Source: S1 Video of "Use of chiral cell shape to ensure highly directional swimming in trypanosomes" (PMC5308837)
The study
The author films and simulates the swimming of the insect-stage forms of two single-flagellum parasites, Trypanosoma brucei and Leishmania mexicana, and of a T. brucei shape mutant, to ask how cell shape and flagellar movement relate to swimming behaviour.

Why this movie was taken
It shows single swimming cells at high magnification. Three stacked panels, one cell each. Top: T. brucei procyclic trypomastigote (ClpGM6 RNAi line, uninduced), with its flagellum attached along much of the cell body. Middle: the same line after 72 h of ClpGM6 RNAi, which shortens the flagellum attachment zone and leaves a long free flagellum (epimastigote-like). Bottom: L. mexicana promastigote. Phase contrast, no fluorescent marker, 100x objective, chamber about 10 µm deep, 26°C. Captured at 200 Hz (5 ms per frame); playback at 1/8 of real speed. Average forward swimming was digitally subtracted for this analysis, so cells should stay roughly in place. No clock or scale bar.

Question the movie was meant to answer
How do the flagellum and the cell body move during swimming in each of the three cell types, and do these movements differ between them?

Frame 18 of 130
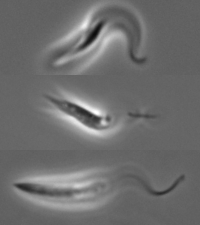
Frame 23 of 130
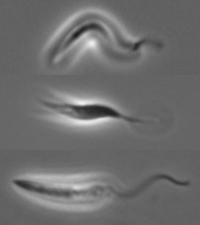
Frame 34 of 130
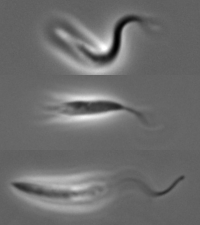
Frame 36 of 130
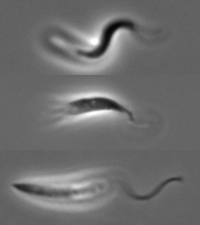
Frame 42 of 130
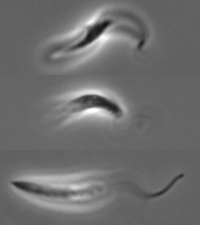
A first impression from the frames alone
The knockdown's bow reversal looks like half a slow roll, not a full one. Seen: the body bow changes side near frames 15-23, stays on the new side through many flagellar beats, and changes back near frames 107-116, about 0.43-0.45 s later. About midway, in frames 61-67, almost the whole body and flagellum come into view together. Posterior blur is dark and splayed before this, then a pale loop later. Inference: if a bent cell rolls steadily, two successive side changes span half a turn. That gives roughly 1.1-1.2 Hz and about 12 beats per turn, not the one turn in eight beats suggested in my summary. The bow would lie in the focal plane at mid-interval, which fits frames 61-67. Slow rolling is therefore better supported than random tilt, though only one half-turn is covered.

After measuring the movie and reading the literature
Shape-mutant trypanosome rolls slowly while swimming
In one filmed mutant cell, the tail goes up, through one side of focus, down, and through the other side of focus within 0.65 seconds, which fits most of one slow roll at roughly 1.2-1.6 turns per second, a behaviour and speed the source paper already reports.

This rests on one knockdown cell, two side changes and less than one turn. A full turn, true height and a steady rate cannot be tested here.

The middle cell lacks most of its flagellum attachment zone. The first reader proposed that its bow changing side, and changing back, spans half a slow roll.

The observation holds. No frames are repeated or spliced. Averaged over beats, body tilt crosses level at frames 32 and 114, 0.41 s apart. The bow also reverses by eye, but our two bow fits disagree on when. The flagellum beats at about 15 Hz, so the interval holds about six beats.

Rocking or tilting could also change the side. Tail focus tests this better. The tail is sharp when up, splayed while descending, sharp again when down, and followed by a pale ring while rising. If it rocked along one arc, the descending and rising passes would look alike. They do not: images correlate at 0.92 within each pass and 0.73 between them (72 pairs). Time-mirrored frames barely correlate (at most 0.15). The tilt measure finds the known roll of one trypomastigote (7.7 Hz) and no side change in one Leishmania cell.

Some measurements go against a steady roll. Successive quarter-turns last about 27, 38 and 44 frames. At frame 130 the tail is still out of focus and less raised than at the start. Sinusoids from 0.4 to 1.35 Hz fit the tilt almost equally well, and the image-state test also gave a net advance in Leishmania. Landmarks suggest 1.2-1.6 Hz, or ten to twelve beats per turn; drift in pitch or height probably contributes.

The source paper already has the finding. It states that these cells rotate longitudinally and more slowly than trypomastigotes. It plots a mean near 1.6 Hz, and three of seven knockdown points at about 1.2-1.4 Hz. It fits one cell at 1.83 Hz with slow tilt and focus loss. One figure disagrees: Fig 5 lists 2.5 rad/s, literally 0.4 Hz, apparently a unit conversion since trypomastigotes are off by the same factor. Bloodstream trypanosomes were earlier shown to roll one way at 2.8 Hz, eight beats per turn.

The first reader's correction, half a turn rather than a full one, is right for this cell and agrees with the paper. What remains is possible unevenness within a turn, which this clip cannot separate from drift. The cause of the roll was not tested here.

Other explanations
Tilt or whole-cell height drift without roll: explains the fast focus change at 57-63 and the unequal quarters; gives the ordered loop only by coincidence. About 9% as sole cause; it probably adds to the roll.

Rocking back and forth: predicts one shared defocus pattern on both level passes and time-mirror similarity. Found 0.73 between against 0.92 within, and time-mirror correlation at most 0.15. About 4%.

Bending of the body without roll: does not change the tail's defocus pattern in this order. About 1%.

Splice or subtraction artefact: no jump; the subtraction assumes constant velocity. Under 1%.

Faster roll, one turn in eight beats (about 1.9 Hz): needs tilt crossings about 52 frames apart against 82 measured. The first quarter alone (27 frames) would fit about 1.85 Hz, so it is disfavoured for the whole clip and not for its start.

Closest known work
PMC5308837 (source, opened): the same behaviour in the same cell type, with rates spanning this cell. Left over: only the turn-by-turn timing in this clip.
PMC3499580 (passages opened): bloodstream T. brucei roll one way at 2.8±0.4 Hz (n = 58), 8±2 beats per turn, attributed to body asymmetry; argues against rocking. Different stage, no knockdown.
PMC6737910 (passages opened): multifocal 3D imaging of T. brucei and Leishmania; some Leishmania beat planes turn over seconds; notes the source paper's fit needs constant rotation. No ClpGM6 knockdown in the passages read.
PMC5570225 (passages opened): rotation of procyclic and other tsetse stages, not this knockdown.

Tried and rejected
Posterior core brightness as a defocus sign: strip axis missed the tail; replaced by tilt-corrected patches.
Mid-body and posterior darkness phases as a measure of roll handedness: poor fits in the top panel (R2 0.12-0.47), so no handedness claim.
Bow from halo midline: negative excursion too small to date reversals.
Leishmania bow from ridge fit: drifted after frame 85 when the tail met the crop edge; halo-midline fit was stable.
Principal-component phase: failed its negative control (Leishmania 1.36 net turns); kept as weak support only.

